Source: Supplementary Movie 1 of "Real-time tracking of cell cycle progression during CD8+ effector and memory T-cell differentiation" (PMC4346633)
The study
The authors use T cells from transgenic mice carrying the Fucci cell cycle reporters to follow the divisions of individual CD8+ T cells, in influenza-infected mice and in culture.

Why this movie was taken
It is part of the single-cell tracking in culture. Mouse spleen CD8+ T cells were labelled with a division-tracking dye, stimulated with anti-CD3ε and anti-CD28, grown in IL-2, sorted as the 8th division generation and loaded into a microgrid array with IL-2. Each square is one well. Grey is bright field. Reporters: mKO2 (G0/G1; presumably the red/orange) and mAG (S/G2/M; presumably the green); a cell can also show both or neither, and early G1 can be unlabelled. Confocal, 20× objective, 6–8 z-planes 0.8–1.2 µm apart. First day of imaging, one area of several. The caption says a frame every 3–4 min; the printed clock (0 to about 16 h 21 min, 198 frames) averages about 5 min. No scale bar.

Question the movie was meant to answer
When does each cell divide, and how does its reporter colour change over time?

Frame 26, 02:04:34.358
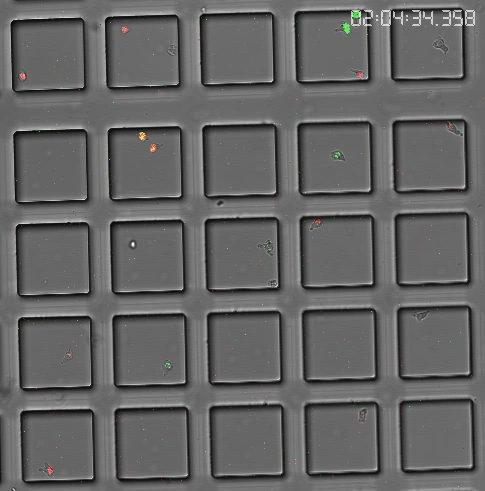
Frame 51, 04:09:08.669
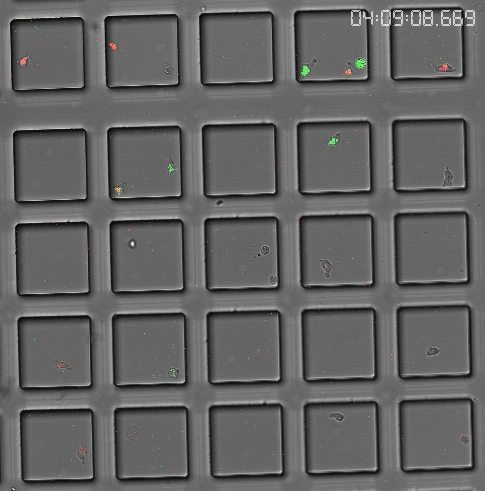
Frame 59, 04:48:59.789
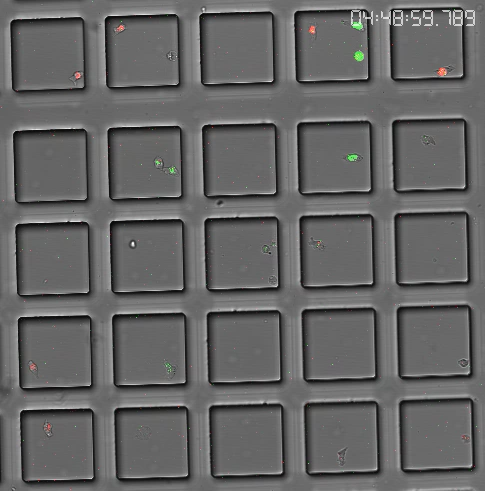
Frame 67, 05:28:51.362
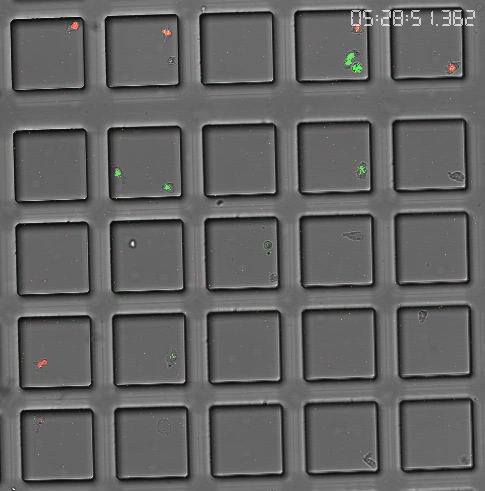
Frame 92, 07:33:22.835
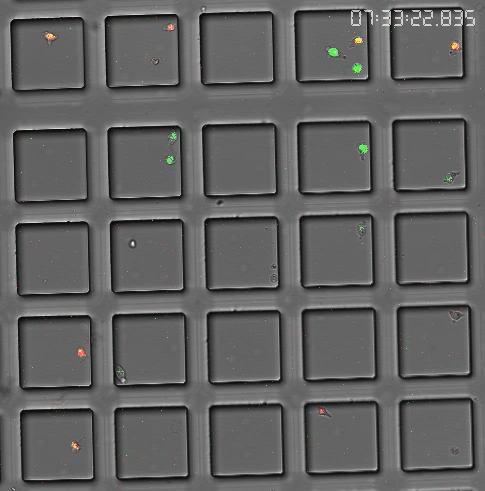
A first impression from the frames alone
Two cells go from mKO2 to mAG through a long blank gap instead of an overlap. Seen: the second-row end-well cell loses weak mKO2 at about 2 h 30 min and shows only mAG specks until about 6 h 10 min. The third-row cell has dim mKO2 until about 4 h 20 min, specks of mAG after 5 h, and steadier mAG near 7 h. Other cells carry both reporters for hours. Both blank-gap cells later divide, so they were cycling. Established: a Fucci-negative cell is usually read as early G1. Inference: some unlabelled cells here are in late G1 or early S, so double-negative snapshots could misplace cells in the cycle. Low reporter expression could produce the same gap.

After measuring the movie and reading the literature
Two dim cells look blank between red and green
Two of ten traces in one movie, both of dividing T cells with the faintest red G1 label, lose that label about one to two hours before the green S/G2/M label shows; a detection limit is the likeliest cause, but this could not be tested directly.

What could not be tested comes first. The movie has no DNA-synthesis marker and its colours are thresholded display values, so neither the cause of the blank nor its place in the cycle can be shown. There is no repeat: the second movie lasts 3.65 h and showed no clear full transition in the frames viewed.

A Fucci cell is expected to pass from mKO2 (G1) through a double-positive state to mAG (S/G2/M), with a blank just after division. In 2 of 10 traces the order is red, blank, green, followed by division. In the second-row end well red is above background until about frames 29-36 and green from 61-68; in the third-row fourth well the bins are 53-60 and 69-76. The blank is therefore about 2 h and about 1 h, shorter than first reported, because faint green specks come before steady green. Smoothed thresholds give longer gaps, 95 to 249 min, but the sign never changes.

The other 8 traces overlap under every one of these settings. Both colours occupy the same small window in 10 to 62 frames of each of those 8, and in none of the 2 gap cells.

The 2 gap cells are the 2 dimmest in mKO2. Brightness and gap correlate over ten traces (rho -0.77, p=0.009) and over the seven single cells (rho -0.86, p=0.014). Without the two cells neither trend is significant (p=0.14 and 0.19). A detection limit is therefore the likeliest account, at about 60%.

Three measurements speak against it. Raising the mKO2 threshold alone, up to 20-fold, made a gap in only one overlapping trace, the dimmest; the bright cells start mAG hours before mKO2 falls. The two gap cells later have the brightest mAG of all, so they are not poor mAG expressers. And the blank in the second-row cell is not followed by division after the same interval as in the third-row cell (about 12.5 against 9.2 h). A true lag of mAG remains possible at about 30%.

The source paper warns that cycling cells can be double negative with very dim reporters and that uneven expression may contribute, but it draws the blank only after mitosis and does not split DN time by position. Its DN cells are near 2N. Related statements are in print for Fucci lymphocytes and, closest, for PIP-FUCCI endothelial cells, where some unlabelled cells are placed at G1/S. What is left as new is two tracked examples. That unlabelled cells here replicate DNA is unproven.

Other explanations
1. True timing difference, with mAG accumulating later relative to mKO2 loss in these cells (about 30% as main cause). For: raising the mKO2 threshold alone does not reproduce the gap except in one dim trace; a lag of Geminin(1-110) is published in some lines. Against: both cases are the dimmest in mKO2. Display-thresholded colours cannot separate this from rival 0 (detection floor).
2. Cells replicate DNA while unlabelled. This is a statement about cycle position and can hold with either cause; untested. Interval from mKO2 loss to division: about 9.2 h in the third-row cell and about 9.5 h in the overlapping r2c2 pair, but about 12.4-12.8 h in the second-row cell, so mKO2 loss does not give a fixed time before division. The paper's DN-gated cells are close to 2N, which allows very early S but gives no support for replication.
3. Focus or cell shape (about 5% as main cause). Coloured and blank frames alternate, so it adds flicker; it does not readily explain 0/16 red hits in frames 37-52.
4. Unseen division giving an early-G1 blank (under 3%): one cell in every frame viewed; not every frame was viewed.
5. Bleaching or colour noise (under 3%): other cells keep or gain mKO2 in the same frames; empty wells stay near zero.

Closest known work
Nearest: PMC11564245 (opened, passages), PIP-FUCCI endothelial cells: some lines show a lag of Gem(1-110) accumulation, and unlabelled cells are likely partly 'right at the G1/S transition'. Same idea; different Cdt1 degron and cell type, so it does not prove the same for mKO2-hCdt1(30/120).
PMC4346633 (source, opened): same cells; warns of dim DN cells and uneven expression; does not place a blank at G1/S.
PMC3774768 (opened, passages): Fucci haematopoietic lines; lymphocytes are heterogeneous in both reporters, and the double-negative gate should contain cells that failed to make either. Flow cytometry, no tracking through G1/S.
PMC4178124 (opened, passages): Fucci beta cells; rare EdU+ cells are orange-positive/green-negative, explained by a short lag. Orange is still on there, so not a blank.
Searched inside, no relevant passage found: PMC13705591, PMC12580303, PMC9641140, PMC13458459. PMC10958192: abstract only.
Left as new: two tracked CD8+ T cells that show the blank before mAG and then divide.

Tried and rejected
Whole-cell mean colour after bright-field segmentation diluted the speckled signal and sometimes missed the cell; replaced by local-window sums. Raising the mKO2 threshold alone did not create gaps except in r4c5, against the simplest detection account. Linear back-extrapolation of mAG hits zero at frames 82 and 79, after the first specks, so it cannot date onset. I suspected that overlaps in two-cell wells came from different cells; both colours do occur in the same window there (24-48 frames in two wells, 10 in the third), so this was not the explanation. The first script failed on an import.

